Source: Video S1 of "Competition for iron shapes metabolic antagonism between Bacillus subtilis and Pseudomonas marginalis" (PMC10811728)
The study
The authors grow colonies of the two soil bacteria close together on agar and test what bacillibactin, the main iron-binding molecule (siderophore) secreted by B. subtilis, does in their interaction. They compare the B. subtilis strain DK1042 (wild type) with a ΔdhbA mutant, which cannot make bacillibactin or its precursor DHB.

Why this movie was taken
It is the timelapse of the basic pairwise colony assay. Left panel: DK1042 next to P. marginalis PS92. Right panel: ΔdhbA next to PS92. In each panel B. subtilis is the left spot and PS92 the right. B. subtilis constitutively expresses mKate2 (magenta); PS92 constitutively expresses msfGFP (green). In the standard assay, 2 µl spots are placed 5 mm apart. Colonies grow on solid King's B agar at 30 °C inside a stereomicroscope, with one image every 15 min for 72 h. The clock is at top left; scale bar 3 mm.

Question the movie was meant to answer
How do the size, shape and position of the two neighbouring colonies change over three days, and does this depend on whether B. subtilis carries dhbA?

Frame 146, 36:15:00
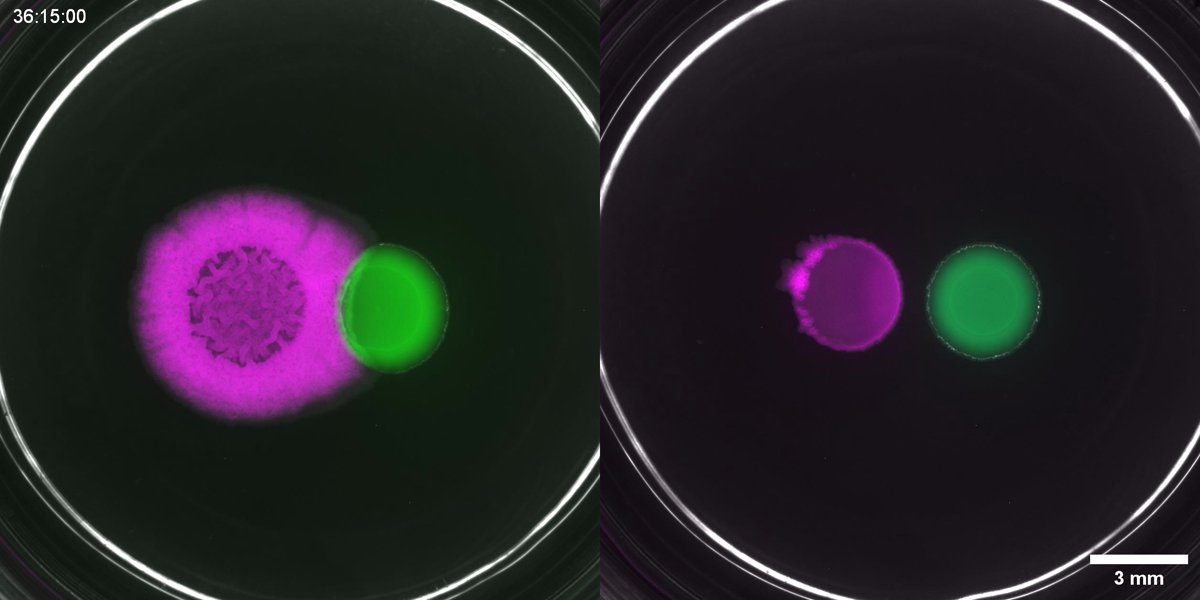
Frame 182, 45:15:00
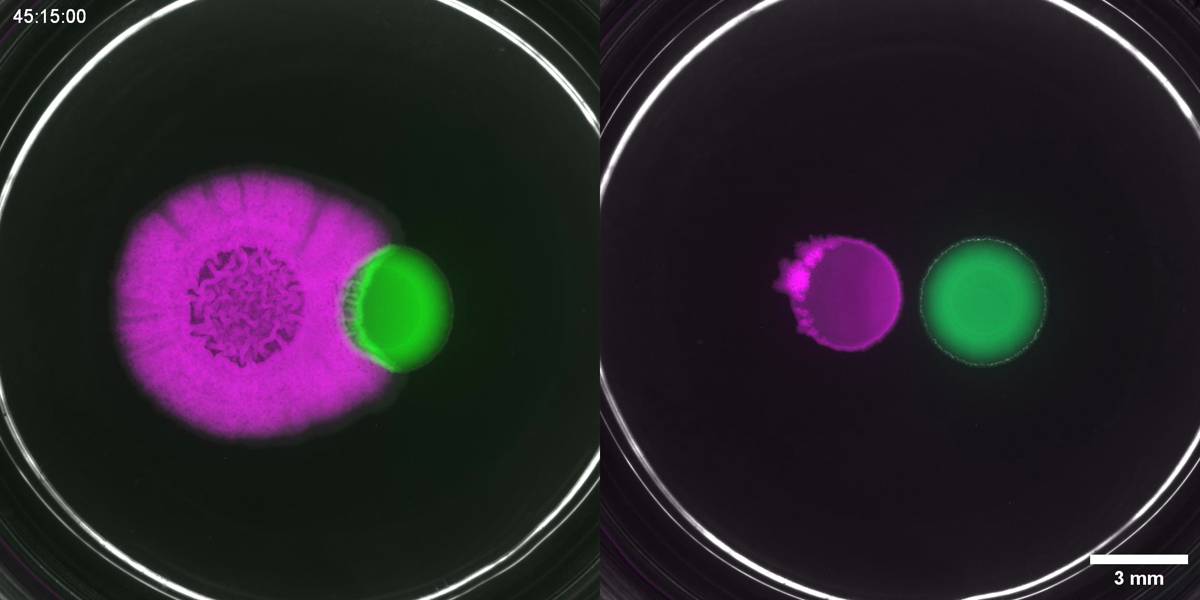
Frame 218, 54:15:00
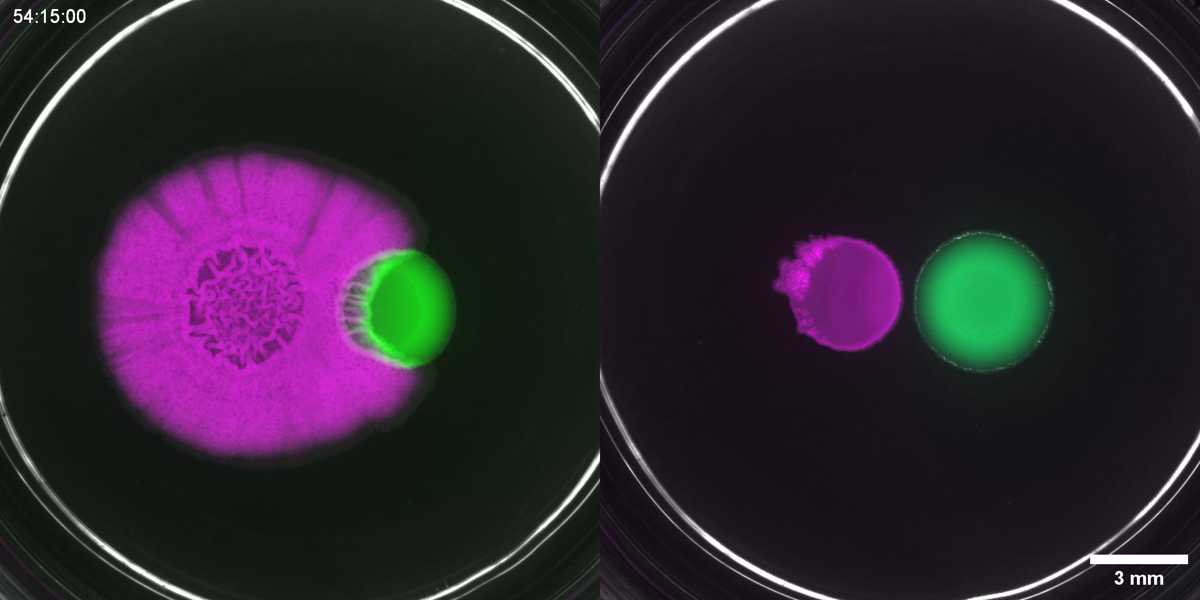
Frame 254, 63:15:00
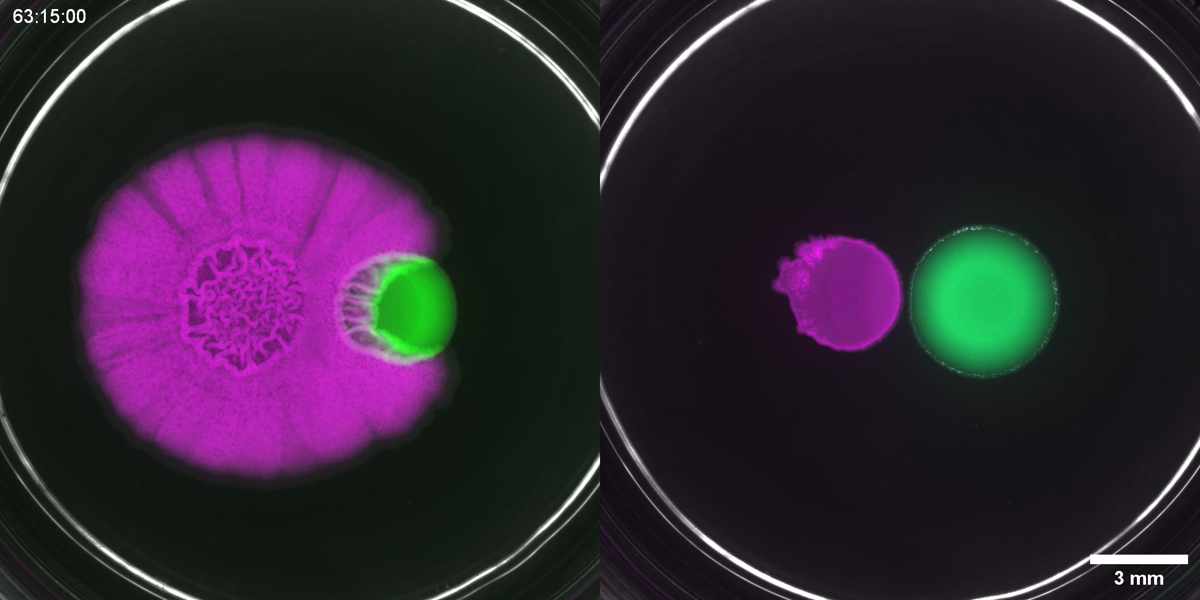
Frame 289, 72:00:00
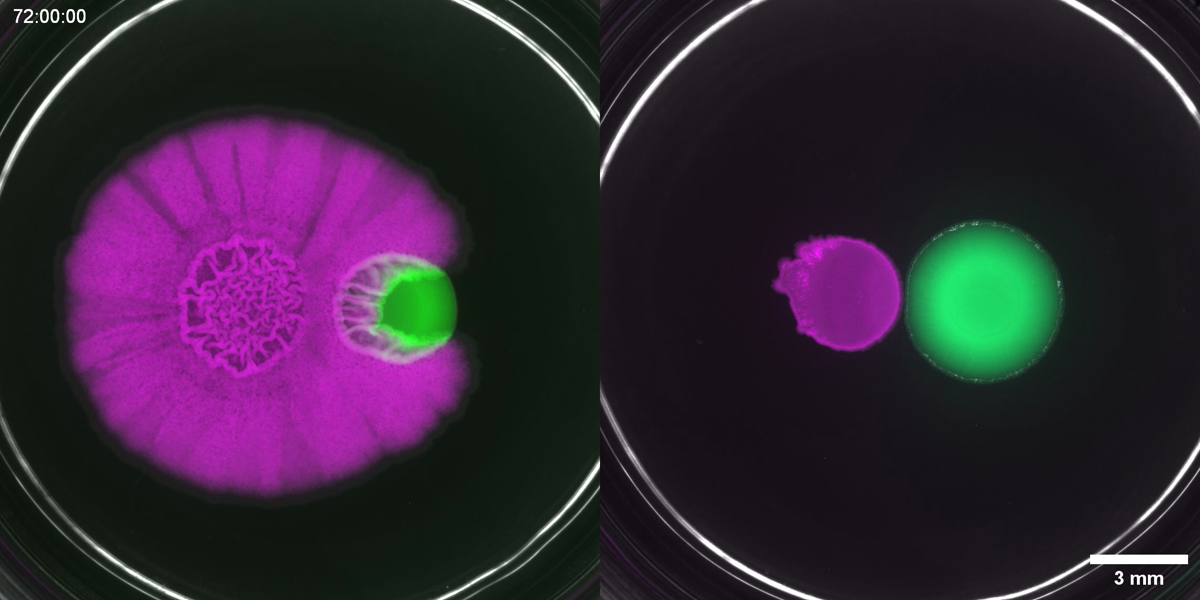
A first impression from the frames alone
The invaded band is organised into regular strands that keep their places and lengthen as PS92 retreats. Seen: from about 39 h the band is not evenly mixed. Pale strands carrying both signals run across it, roughly perpendicular to the front, with darker, signal-poor gaps between them. They stretch from the old PS92 border to the retreating ridge, seem to keep their positions, and lengthen until 72 h. A passive overgrowing sheet should look more uniform. Inference: B. subtilis chains or matrix bundles may enter as fingers with PS92 trapped between them, the overgrowing film may wrinkle under compression, or cleared channels may separate PS92 remnants. The dark gaps hold little of either reporter, so thinning or lysis there is possible. The notes call the strands folds but do not explain their regular arrangement or fixed positions.

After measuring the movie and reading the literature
Lasting ridges form where Bacillus overgrows its neighbour
In one filmed pair, as wild-type Bacillus subtilis took over one side of a Pseudomonas colony, five to seven ridges carrying both species' fluorescence appeared hours behind the front and nearly kept their places while the conquered strip widened; folding of the biofilm is the likeliest cause but was not tested.

In the one wild-type pair filmed, B. subtilis gradually replaces the near side of the PS92 colony, and the replaced strip is not uniform. Five to seven ridges cross it, visible separately in mKate2 and msfGFP. By 72 h the two colour profiles correlate at 0.77-0.92 in mid-band. Bleed-through or reflected light does not explain the green: its slope against red is two to four times that in pure B. subtilis areas, although a cruder 2-D version failed at f223 because of the bright PS92 ridge.

The ridges nearly keep their places. Of 48 peak tracks (four radii, two colours, the same few ridges), 42 reach back 17 h and 38 move no more than 50 um; outer ridges drift and some merge. The colony centre shifts by at most 0.15 px, so the stage is steady. The strip widens from about 0.5 to 1.1 mm between 41 and 64 h. Spacing varies too much by radius (CV 0.07-0.36) to call it regular.

Order of events is the useful part. B. subtilis signal first crosses each radius with little lasting pattern; the red pattern settles 4-9 h later and its contrast grows. The front outline does not match the final ridges in 7 of 7 frames, though it weakly matches the pattern four hours later in four. Invading fingers are thus disfavoured. Red does not fall in the gaps and green falls everywhere, so local clearing is not needed.

The best reading, untested, is wrinkling of a matrix film that carries PS92 residue. The paper's stills agree: ridges on other wild-type plates (Fig 1A, 4C), ridged zones beside kinB and kinE, a smooth tasA zone. These are single images; eps has no overgrown strip and cannot be used.

One result goes against simple folding. Green locks in before red in 68 of 80 overlapping tests, and adds to the prediction of later red in 13 of 20 comparisons, the reverse in none. Either PS92 remnants guide the ridges, or PS92 lies on top and hides early red. This movie cannot say.

The paper states overgrowth; in the passages read it does not describe ridges. The nearest other paper opened reports a wrinkle where B. subtilis engulfs B. simplex; single-species buckling is well studied. This is a new case of a known kind, n=1, worth optical sections with a dead-cell stain.

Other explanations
1) PS92 residue template: remnants left by the retreating green ridge are laid out first and B. subtilis thickens on or round them (about 30%; may act together with folding). For: green leads red. Against: tests are from one pair and not independent; early red is dim and seen through PS92, although its 30-min repeatability is 0.79-1.00; tasA smoothness is not predicted.
2) Invading chains or bundles of B. subtilis (about 8%). Against: no match of front to final strands in 7 of 7 frames, green leads. For: weak positive match to the pattern 4 h later (up to 0.34) in 4 of 7; 29 um/px cannot resolve bundles.
3) Cleared or lysed channels (about 4%). For: gap green falls to 44-54, near background 34. Against: strand green falls too and gap red does not. Dead cells untested.
4) Reflection, bleed-through or compression artefact (about 3%). Against: slope controls, persistence, stills. The f223 2-D slope did not separate them.

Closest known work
PMC10811728 (source, opened): same assay; overgrowth stated, ridges pictured, not described in passages read.
PMC5515258 (opened, passages), nearest other paper: B. subtilis engulfs B. simplex, chains invade, the colony becomes covered in B. subtilis matrix, a thick wrinkle forms in the interphase. Same: wrinkle tied to engulfment. Left as new here: an array of several ridges in the conquered strip of a Pseudomonas, their time course, near-fixed positions and green-before-red order.
PMC6478825 (opened, passages): B. subtilis with P. chlororaphis; fewer wrinkles at contact, matrix loss lets Pseudomonas invade. Opposite direction.
PMC12934947 (opened, passages): EPS plus PGA needed for macroscopic wrinkles, buckling model; one species.
Abstract only: PMC4403855 (van Gogh bundles), PMC9208754 (adhesion and wrinkling). Asally 2012 (death-focused wrinkles) seen only as a citation in a check.

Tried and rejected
Fingering front: no match to final strands 7 of 7, weak match to +4 h pattern in 4 of 7, so disfavoured, not excluded. Bleed-through: slope controls pass in angular form, fail in the f223 2-D box. Channel lysis: not supported. Dish-edge registration discarded as inconsistent; colony-centre wrinkles used. Strict regularity: CV 0.07-0.36, not claimed. Shift null weak at r=38. My first claim that both reporters rise together in strands was wrong: absolute green falls in both while contrast grows. Green lead at threshold 0.7 with end f289 is only 6 of 10 radii, red first in 4; 7 of 20 partial correlations do not exceed the null.

